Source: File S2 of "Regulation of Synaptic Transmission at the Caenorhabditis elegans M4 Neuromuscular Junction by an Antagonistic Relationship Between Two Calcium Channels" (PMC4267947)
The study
The authors use worms with a mutation in eat-5, which encodes an innexin (gap junction protein), to look for genes that regulate transmission from motor neuron M4 to the terminal bulb muscles of the pharynx, the feeding organ. They score growth on the bacterial strain DA837 and pharyngeal pumping in first-stage (L1) larvae.

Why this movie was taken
It is one of three recordings of L1 feeding. The file has no descriptive caption; from the order of citation in the text it is most likely the eat-5 single mutant, with File S1 wild type and File S3 eat-5; slo-1, but this is inferred. The larva, 1 to 3 h after hatching, is mounted with DA837 bacteria on an agar pad and filmed in DIC (63x, NA 1.4). Single panel, grey scale, no fluorescent marker; downsampled to 640 x 480. Of 1998 frames about 500 are distinct, so many repeat. No clock or scale bar; real frame interval not stated.

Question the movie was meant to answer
How often do the anterior pharynx (corpus) and posterior pharynx (terminal bulb) contract, and how are their contractions related in time?

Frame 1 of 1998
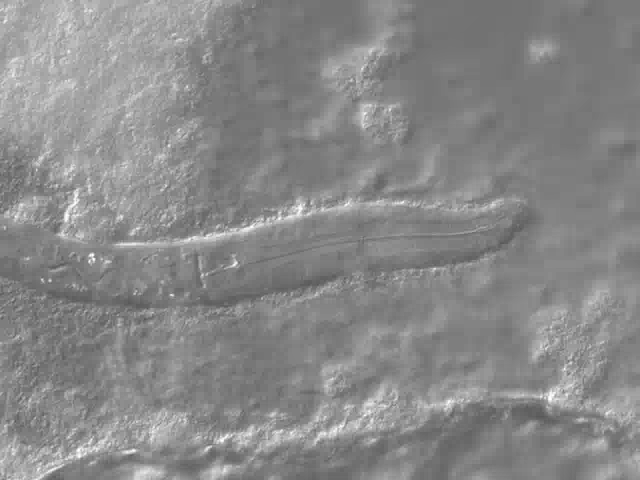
The pharynx of this L1 larva is a muscular tube that sucks in bacteria, concentrates them and crushes them. In each pump, radial muscles of the corpus and terminal bulb shorten and pull the three-sided lumen open; relaxation closes it, expelling liquid while trapping cells. Terminal bulb contraction also rotates the cuticular grinder plates. From other work, cholinergic motor neuron MC paces the corpus, and gap junctions carry excitation through the muscle so that both ends contract almost together. M4 drives isthmus peristalsis and also synapses on the terminal bulb.

Losing the innexin EAT-5 uncouples front from back, so if this is the eat-5 mutant, as inferred, terminal bulb contractions should depend more on M4 input. Comparing corpus and bulb timing therefore probes that synapse without direct electrical recording.

At this moment the corpus appears relaxed: its lumen is a thin, closed line running back from the mouth, with no visible gap between its walls. The refractile structure at the rear, just ahead of the granular intestine, is probably the grinder in the terminal bulb. The larva lies among DA837 bacteria, so food is available, but one frame cannot reveal pumping rate, grinder motion or coordination.

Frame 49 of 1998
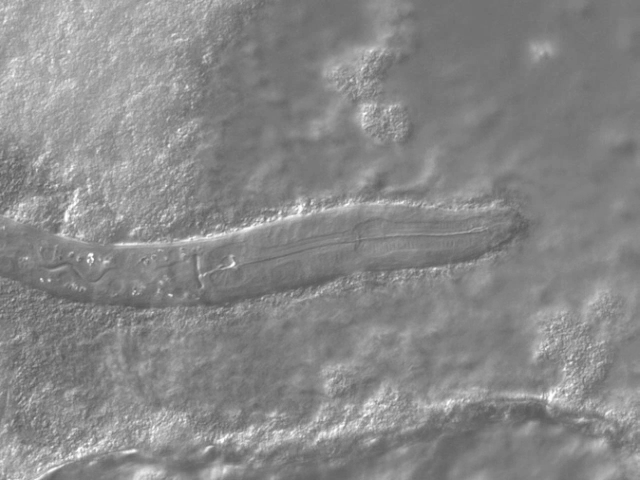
The corpus muscles fire twice, briefly, in this interval. Around frames 17 and 37 the corpus lumen widens along most of its length, from just behind the mouth to the front of the isthmus, and each time it is a thin line again by the next distinct image. This fits two pumps: the radially arranged filaments, visible as fine cross-striations beside the lumen, shorten and pull the walls apart, then relax. Both openings stop at the isthmus, whose lumen stays narrow.

The grinder keeps its resting shape through both pumps and the images around them. The terminal bulb therefore probably did not follow either one, as expected if coupling through EAT-5 is lost, although a twitch shorter than the image interval cannot be excluded.

Meanwhile the nose swings from a tilted position to nearly straight, while the body behind stays put. Head body-wall muscles probably drive this, as in foraging movements; it is separate from pumping. At frame 49 the corpus is relaxed.

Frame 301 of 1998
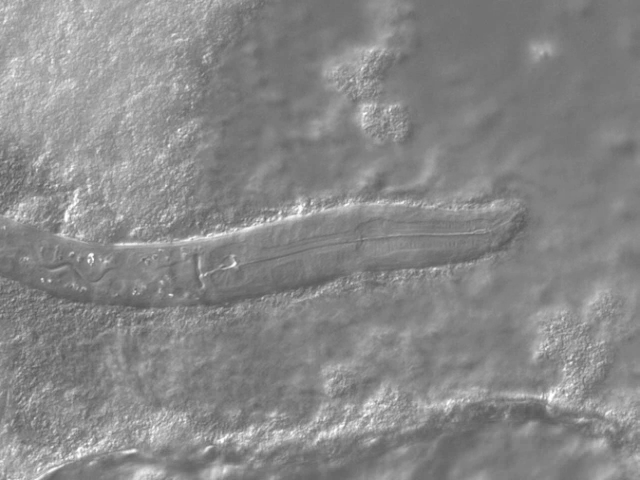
The corpus muscles pump eight times, and the terminal bulb muscles join the first of these pumps. The corpus lumen opens at about frames 85, 113, 169, 197, 217, 241, 257 and 293, each time for only one or two distinct images.

At 85 and 89 the grinder plates swing round and draw backward, and by 93 they are back in their resting shape: a clear bulb contraction. The grinder has already shifted slightly at 81, with the corpus still closed, so the bulb may have started first. The anterior isthmus opens with it, and as the bulb relaxes an opening passes backward through the isthmus, from its middle at 93 to just ahead of the grinder by about 109. That is isthmus peristalsis, which in other work carries food to the bulb and requires M4 (PMC6499512), so M4 was probably active here.

The other seven pumps stop sharply at the corpus–isthmus boundary and leave the grinder at rest, including 241, where the corpus is caught relaxing. Excitation therefore usually stays in the corpus, as expected without EAT-5, while isthmus and bulb fire together as a separate unit. The nose tilts and straightens independently of lumen state.

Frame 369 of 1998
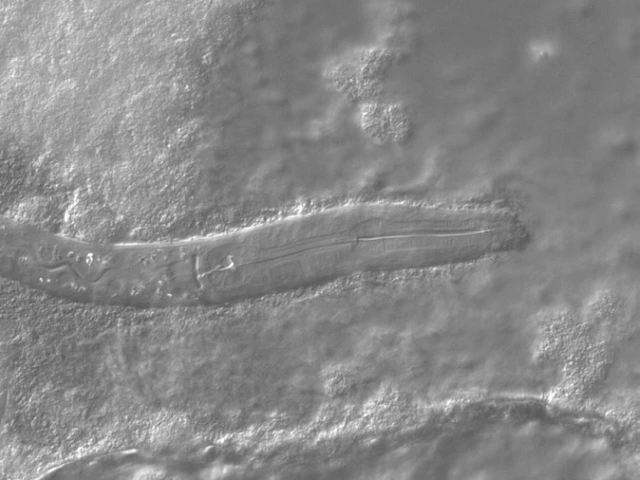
The corpus muscles pump at about frame 333 and contract again at the end of this interval. The lumen opens at 333, somewhat less widely than in most pumps, is a thin line again by 337 and stays closed through 365; by 369 its walls have parted from behind the mouth to the back of the corpus. Quiet gaps of nearly 40 frames on either side of 333 make this one of the slower stretches so far, probably reflecting variable excitation from MC or the muscle's own rhythm.

Both openings end abruptly at the corpus–isthmus boundary, and the grinder keeps its resting shape. For the pump at 333 the bulb does not follow in the images after it, as expected if loss of EAT-5 uncouples the two ends. Frame 369 catches a pump at its start, so a later isthmus or bulb response remains possible.

The head straightens between frames 312 and 324 while the corpus is relaxed, and stays straight as the corpus opens, further separating nose movement from pumping.

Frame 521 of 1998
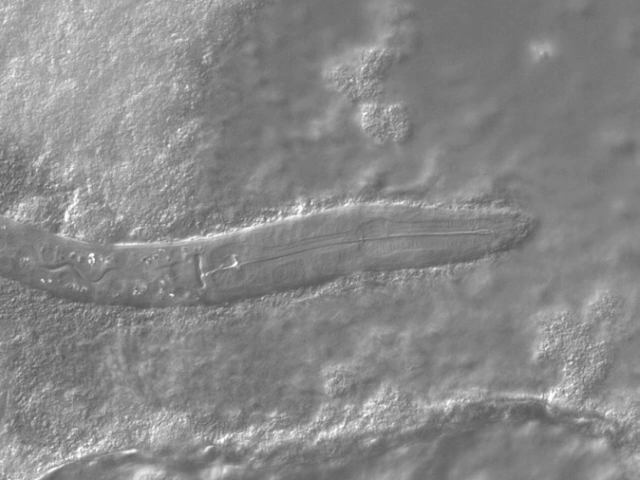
The terminal bulb muscles contract just after the corpus pump that began at frame 369. At 373 the corpus is closing from the rear, the anterior isthmus has opened, and the grinder starts to turn; at 377 it is fully turned with the corpus already closed, and by 385 it has returned to rest. Here the corpus clearly leads the bulb, by about one distinct image.

As the bulb relaxes, an opening travels backward along the isthmus, from its middle at about 381 to just ahead of the grinder by 400. This second isthmus peristalsis again follows a bulb contraction. Because peristalsis depends on M4 in other work (PMC6499512), M4 input probably accompanies both events, although it is not seen.

The corpus then pumps at about 397, 421, 461, 481 and 505, each over within one distinct image, so it does not rest for long. None of these openings passes the corpus–isthmus boundary and the grinder stays still, even at 397 while peristalsis is still finishing. That fits excitation failing to spread backward if this is the eat-5 mutant.

The nose tip shifts slightly back and forth and ends farther forward, with the corpus both open and closed, so head movement probably drives it.

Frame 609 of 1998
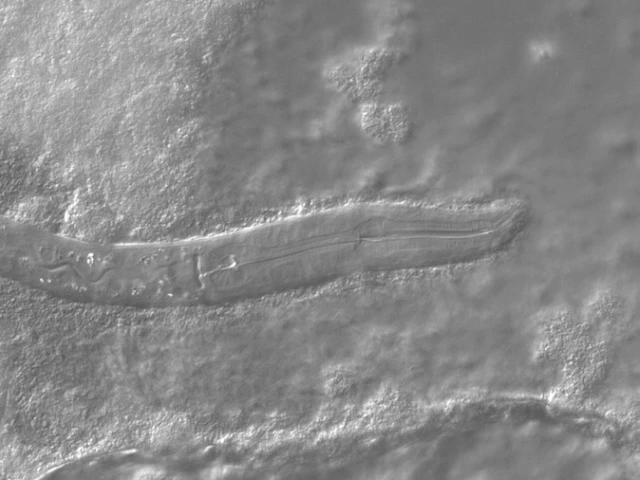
The corpus muscles pump four times, at about frames 537, 561, 589 and 609, each opening gone by the next one or two distinct images. The gaps are 20 to 32 frames, so the corpus keeps up a fairly steady rhythm, probably paced by MC or by the muscle itself. The openings at 537 and 561 are shallower than that at 589; the images may catch different phases of a fast pump, or the contractions may differ in strength.

Every opening stops at the corpus–isthmus boundary, and the grinder holds its resting shape before, during and after the first three. The terminal bulb therefore does not follow them, consistent with weak coupling if EAT-5 is lost. Frame 609 cannot exclude a later response to the last one.

Head muscles probably bend the nose sharply to one side just before the last pump, and the mouth channel bends with it. The bend is already present at 601 with the corpus relaxed, so it does not depend on corpus contraction.

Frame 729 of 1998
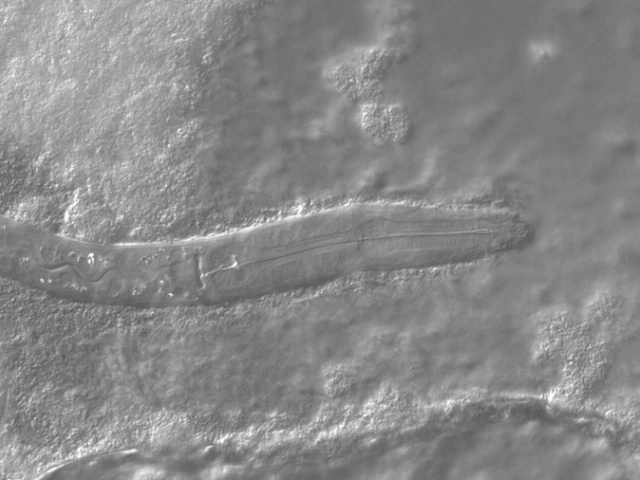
The corpus muscles keep pumping without a long rest. The pump caught at frame 609 is over by 613, and new openings appear at about 629, 641, 673, 697 and 721, each lasting about one distinct image. The pumps at 629 and 641 are separate, because the lumen closes between them; they are only about 12 frames apart, showing how quickly the muscle can recover and fire again.

The terminal bulb gives no visible response to any of them. The grinder keeps its resting shape and the openings end at the corpus–isthmus boundary, so even two pumps in quick succession do not carry excitation backward. Brief twitches between images remain possible, but the bulb contractions seen so far each lasted two or three distinct images.

Head muscles straighten the nose between 609 and 649, across both open and closed phases of the corpus. The nose then tilts slightly and straightens again, also independently of pumping.

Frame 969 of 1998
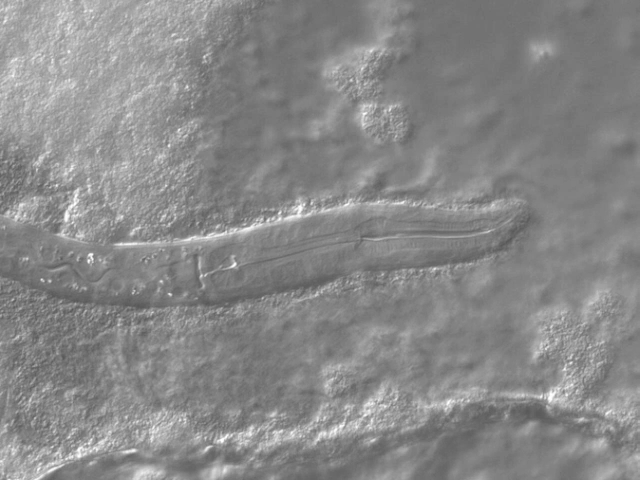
The corpus muscles pump nine times, at about frames 745, 765, 809, 853, 877, 905, 929, 949 and 969. Each opening is gone within one or two distinct images, and the intervals are mostly 20 to 30 frames, with two longer ones of about 44 around 809. The corpus is therefore active throughout, with a rhythm that varies moderately, probably set by MC or by the muscle itself.

Every opening ends at the corpus–isthmus boundary, and the grinder keeps its resting shape across all of them. If this is the eat-5 mutant, excitation is probably failing to pass from corpus to isthmus muscle. The isthmus also shows no backward-moving opening here, so there is no sign of M4-driven peristalsis in this stretch.

Head muscles probably bend the nose to one side between 905 and 921, while the corpus is closed, and carry the front of the pharynx with it. The bend persists through three pumps and the closed phases between them, so neither movement requires the other.

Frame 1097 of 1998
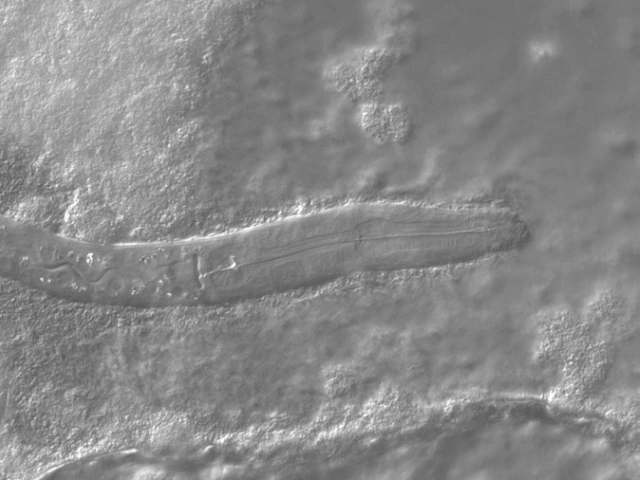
The corpus muscles pump four times, at about frames 985, 1025, 1053 and 1093, and relax fully between. The pump seen at 969 is over by the next distinct image, and the last opening has closed by 1097. The gaps of 28 to 40 frames after 985 are slightly longer than in the previous stretch, which fits moderate variation in corpus excitation.

The openings end abruptly at the corpus–isthmus boundary, and the grinder keeps its resting shape before, during and after each completed pump. The terminal bulb therefore again shows no visible response, consistent with excitation failing to reach it. The isthmus stays narrow as well, so the block probably lies at the corpus–isthmus boundary.

The nose is tilted to varying degrees with the corpus both open and closed, bends more around 1053 to 1061, and straightens by about 1081. Head muscles probably produce this independently of pumping.

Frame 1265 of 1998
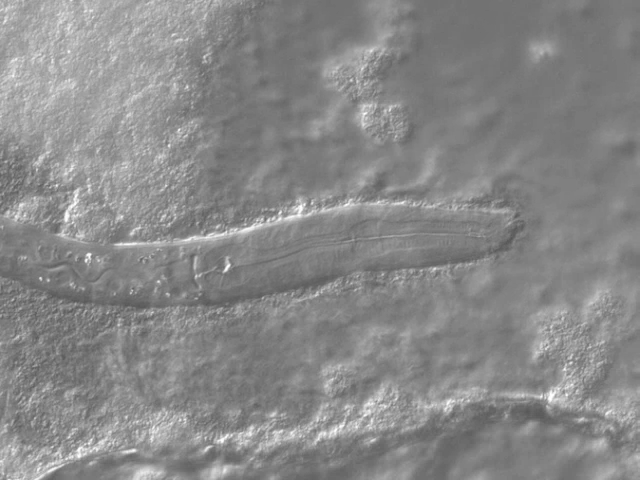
The terminal bulb muscles begin to contract at the end of this interval while the corpus is still relaxed. At frame 1265 the grinder has turned and drawn backward, after keeping its resting shape through 1257, and the anterior isthmus is just beginning to change; the corpus lumen is still a thin line. Here the bulb starts before the corpus, so a forward-to-back wave from the corpus did not trigger it. M4 input or the bulb's own excitability could have started it.

Before that, the corpus muscles pump at about 1149, 1213 and 1233. The gaps of 56 and 64 frames before the second and third mark the slowest stretch so far, and the opening at 1149 is shallow. None of these pumps passes the corpus–isthmus boundary or moves the grinder.

The nose and whole pharynx slide backward from about 1237, probably through head retraction by body-wall muscles. The grinder moves relative to the valve behind it and changes shape, so retraction does not explain its turn.

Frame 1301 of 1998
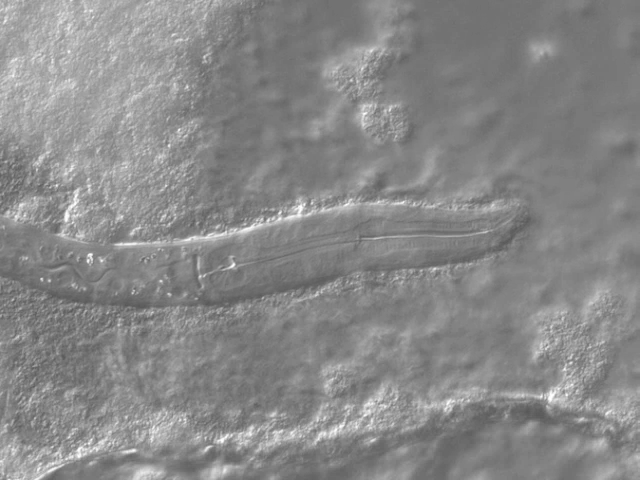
The corpus muscles join the terminal bulb contraction almost at once, then pump again alone. At about frame 1269 the grinder is fully turned and the corpus and anterior isthmus are open together; by 1273 the corpus has closed while the grinder is still turned, and by 1277 the bulb has relaxed. The bulb started first and finished last, but the two contractions overlap, so front and back are nearly coincident rather than independent in this event.

After the bulb relaxes, a faint opening occupies the posterior isthmus from about 1277 to 1289. It resembles the isthmus peristalsis after the earlier bulb contractions, which in other work depends on M4 (PMC6499512), so M4 was probably active.

The next corpus pump, at 1301, is different: its opening ends at the corpus–isthmus boundary and the grinder has not moved. Two pumps about 32 frames apart thus differ in whether isthmus and bulb take part, as expected if coupling through EAT-5 is lost. A late bulb response to the second remains possible.

The kinked mouth channel straightens and the nose extends, mostly before 1301, probably through head muscles.

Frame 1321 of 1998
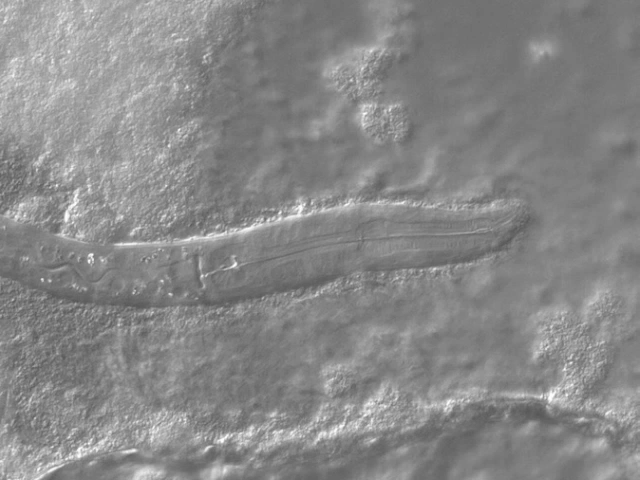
The corpus muscles relax quickly, ending the pump caught at frame 1301: the lumen walls have come together by 1304 and stay closed through 1321. Since the lumen was still closed at 1297, this contraction lasted less than about eight frames. Fast relaxation matters for feeding because, from other work, it expels liquid while leaving bacteria trapped; a small doubled spot that persists at the front of the lumen is more likely cuticle folds than trapped food.

The terminal bulb muscles do not visibly respond: the grinder keeps its resting shape and position during and after relaxation, and the isthmus stays narrow. Few distinct images are missed here, so a late bulb twitch is unlikely, which confirms a corpus contraction without the bulb. The nose hardly moves as the corpus relaxes.

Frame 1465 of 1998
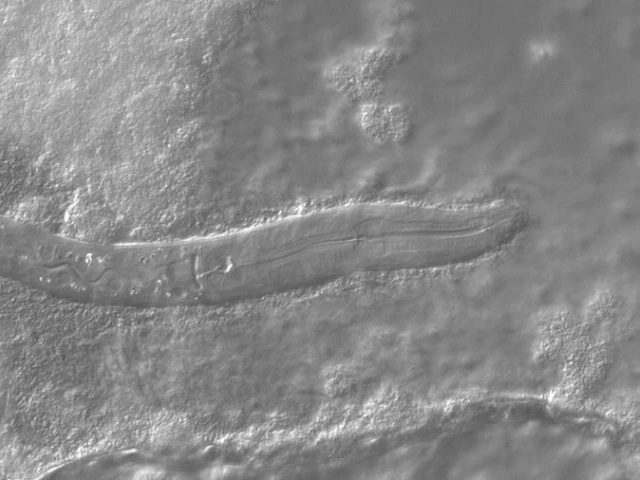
The terminal bulb muscles contract again at the end of this interval, this time just after the corpus. At about frame 1461 the corpus lumen is wide open while the grinder is still at rest and the isthmus narrow. At 1465 the corpus is closing, the anterior isthmus has opened and the grinder has turned. The corpus thus leads by about one distinct image, as it did at 369. The nose tip barely retracts, so head movement does not explain the grinder's turn.

Two orders of onset have now been seen, bulb first at 1265 and corpus first here. That argues against a fixed wave running from one end to the other, and fits two weakly linked compartments, with isthmus and bulb muscles together forming the rear one. M4 could excite that rear unit directly, although the neuron is not seen.

Earlier in the interval the corpus pumps alone at about 1349 and 1401, stopping at the corpus–isthmus boundary with the grinder still. Gaps of about 50 to 60 frames make this a slow stretch.

Head muscles hold the nose bent through 1441, then release it, unkinking the mouth channel by 1461.

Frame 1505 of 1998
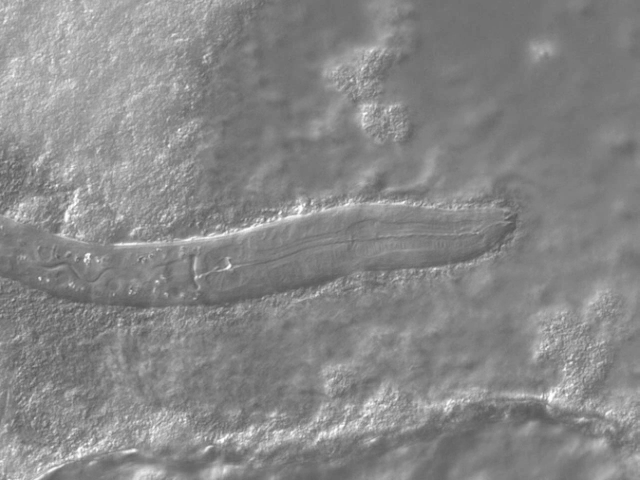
The isthmus muscles carry a peristaltic wave after the terminal bulb contraction begun at frame 1465. The grinder is at its most turned at 1469, with the corpus already closed, and is back at rest by 1473; an opening then occupies the posterior isthmus and moves toward the grinder until about 1489. This is the fourth bulb contraction in the movie, and each one has been followed by an opening of the posterior isthmus. In other work such peristalsis always follows a pump and requires M4 (PMC6499512), so M4 activity probably accompanies the events in which the bulb fires.

The corpus muscles fire once more while that wave is finishing: the lumen begins to part at 1481, is wide open at 1485 and closed by 1489. Its opening ends sharply at the isthmus and the grinder stays at rest, so the bulb skips this pump. It may still be refractory from the contraction about 16 frames earlier, but it also skips pumps that come after long rests, so failed coupling is a sufficient explanation.

The nose draws back and its mouth channel kinks by 1505 with the corpus relaxed, again pointing to head muscles.

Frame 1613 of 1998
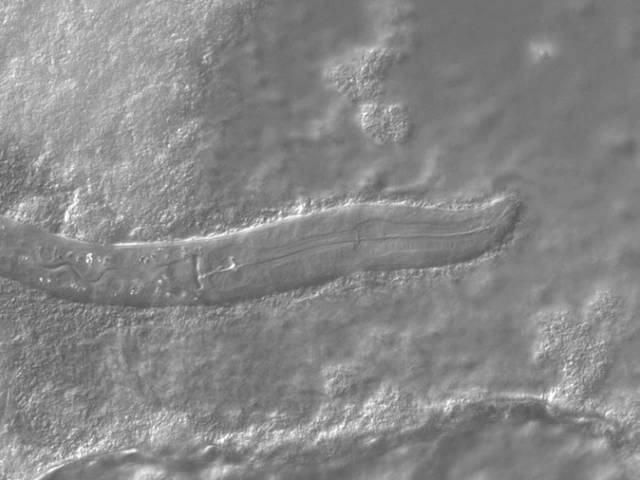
The corpus muscles pump three times, and the terminal bulb shows no response. The corpus lumen opens at about frames 1541, 1573 and 1597 and is closed again within one or two distinct images; at 1577 the second pump is still relaxing, with the rear of the corpus closed and the front slightly open. Each opening stops abruptly at the isthmus.

The grinder keeps its resting shape in every view, and the isthmus shows neither the anterior opening nor the backward wave that accompanied earlier bulb contractions. These pumps therefore resemble 1485 rather than 1461, supporting a rear compartment that joins only occasionally, as expected if EAT-5 coupling is lost.

Head muscles probably straighten the kinked mouth channel before the first pump, then bend the nose to one side between 1559 and 1577. The bend persists through 1613, with the corpus both open and closed, so holding it does not require corpus contraction.

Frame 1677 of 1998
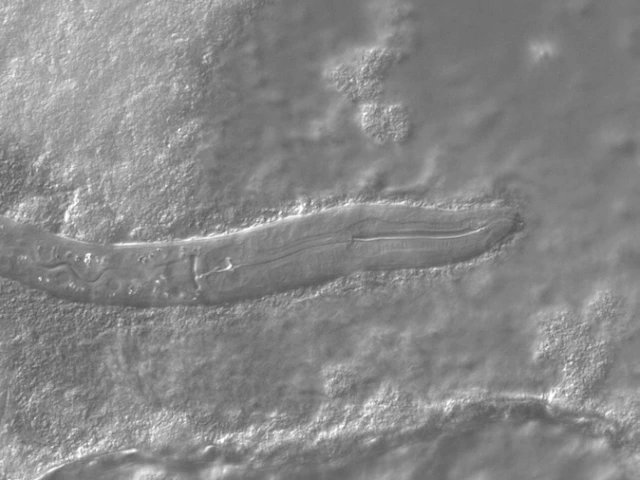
The corpus muscles pump at about frames 1625 and 1649 and contract again at the end of this interval, at 1677. The three openings are evenly spaced, 24 to 28 frames apart. At 1625 the lumen is only modestly open, either because the image catches the pump early or because the contraction is weaker; the wide opening at 1677 shows that the muscle can still contract fully.

The openings stop at the corpus–isthmus boundary, and the grinder keeps its resting shape. The terminal bulb therefore shows no response to the first two, consistent with weak coupling if EAT-5 is lost. For the pump at 1677, a later response remains possible.

Head muscles probably straighten the nose gradually between 1634 and 1677, through both open and closed phases of the corpus.

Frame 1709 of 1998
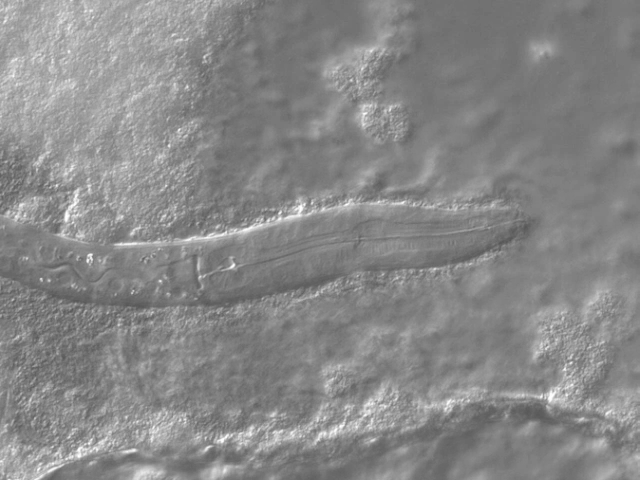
The corpus muscles finish the pump seen at frame 1677 and fire again, with a brief rest between. The lumen is closed by 1682, stays closed through 1701, is wide open at 1704 and closed again by 1709. The second contraction therefore lasted less than about eight frames, much like the one at 1301, and came about 28 frames after the first, a typical spacing for this animal.

The terminal bulb follows neither pump: the grinder keeps its resting shape and position, and the opening still ends at the corpus–isthmus boundary. With few distinct images skipped, a missed response to the first pump is unlikely, though a late one to the second remains possible. This fits excitation failing to spread backward without EAT-5.

Head muscles probably extend and straighten the nose gradually, across both the open and closed phases of the corpus.

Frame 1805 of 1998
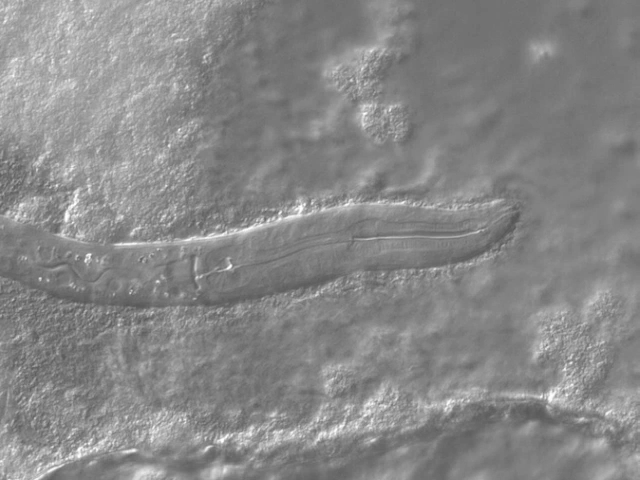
The corpus muscles keep their rhythm after the quick pump at frame 1704, opening at about 1733 and 1761 and again at the end of this interval. By 1805 the lumen walls have parted from the corpus–isthmus boundary forward to the base of the mouth channel. The spacing lengthens from about 28 to 44 frames, within the range seen before.

The grinder keeps its resting shape throughout, so the terminal bulb gives no visible late response to the 1704 pump and none to the two that follow. One to the pump at 1805 remains possible. The sharp rear limit of every opening again fits excitation failing to spread backward without EAT-5.

Head muscles probably bend the nose progressively from 1725 to about 1773. Two pumps fall within this slow bend and the corpus is closed for the rest of it, so the bend proceeds independently of pumping. The small refractile spot at the front of the lumen stays put when the corpus opens, which makes cuticle more likely than trapped food.

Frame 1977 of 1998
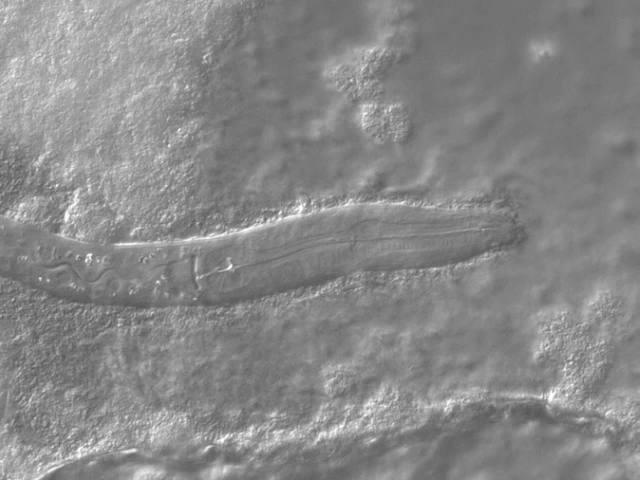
The corpus muscles pump five times, at about frames 1829, 1853, 1893, 1925 and 1949, with the lumen closed between and again at 1977. The pump at 1893 is a full contraction that occurs while the nose is drawn back and its mouth channel kinked, so head retraction does not prevent corpus pumping.

The terminal bulb muscles give no visible response: the grinder keeps its resting shape while the whole pharynx slides back and forward with the head, and each opening ends at the corpus–isthmus boundary. At 1857 the corpus is caught relaxing and the isthmus is still narrow, so the anterior isthmus does not simply open late. Up to here more than sixty corpus pumps accompany only four bulb contractions, beginning at about 81, 373, 1265 and 1465. That lopsided pattern fits excitation rarely crossing into the isthmus without EAT-5, with M4 input probably too weak or infrequent to compensate, although neither genotype nor M4 activity is shown directly.

Head muscles probably straighten the nose by 1948, and it stays extended after the corpus relaxes, so pumping does not hold it there.

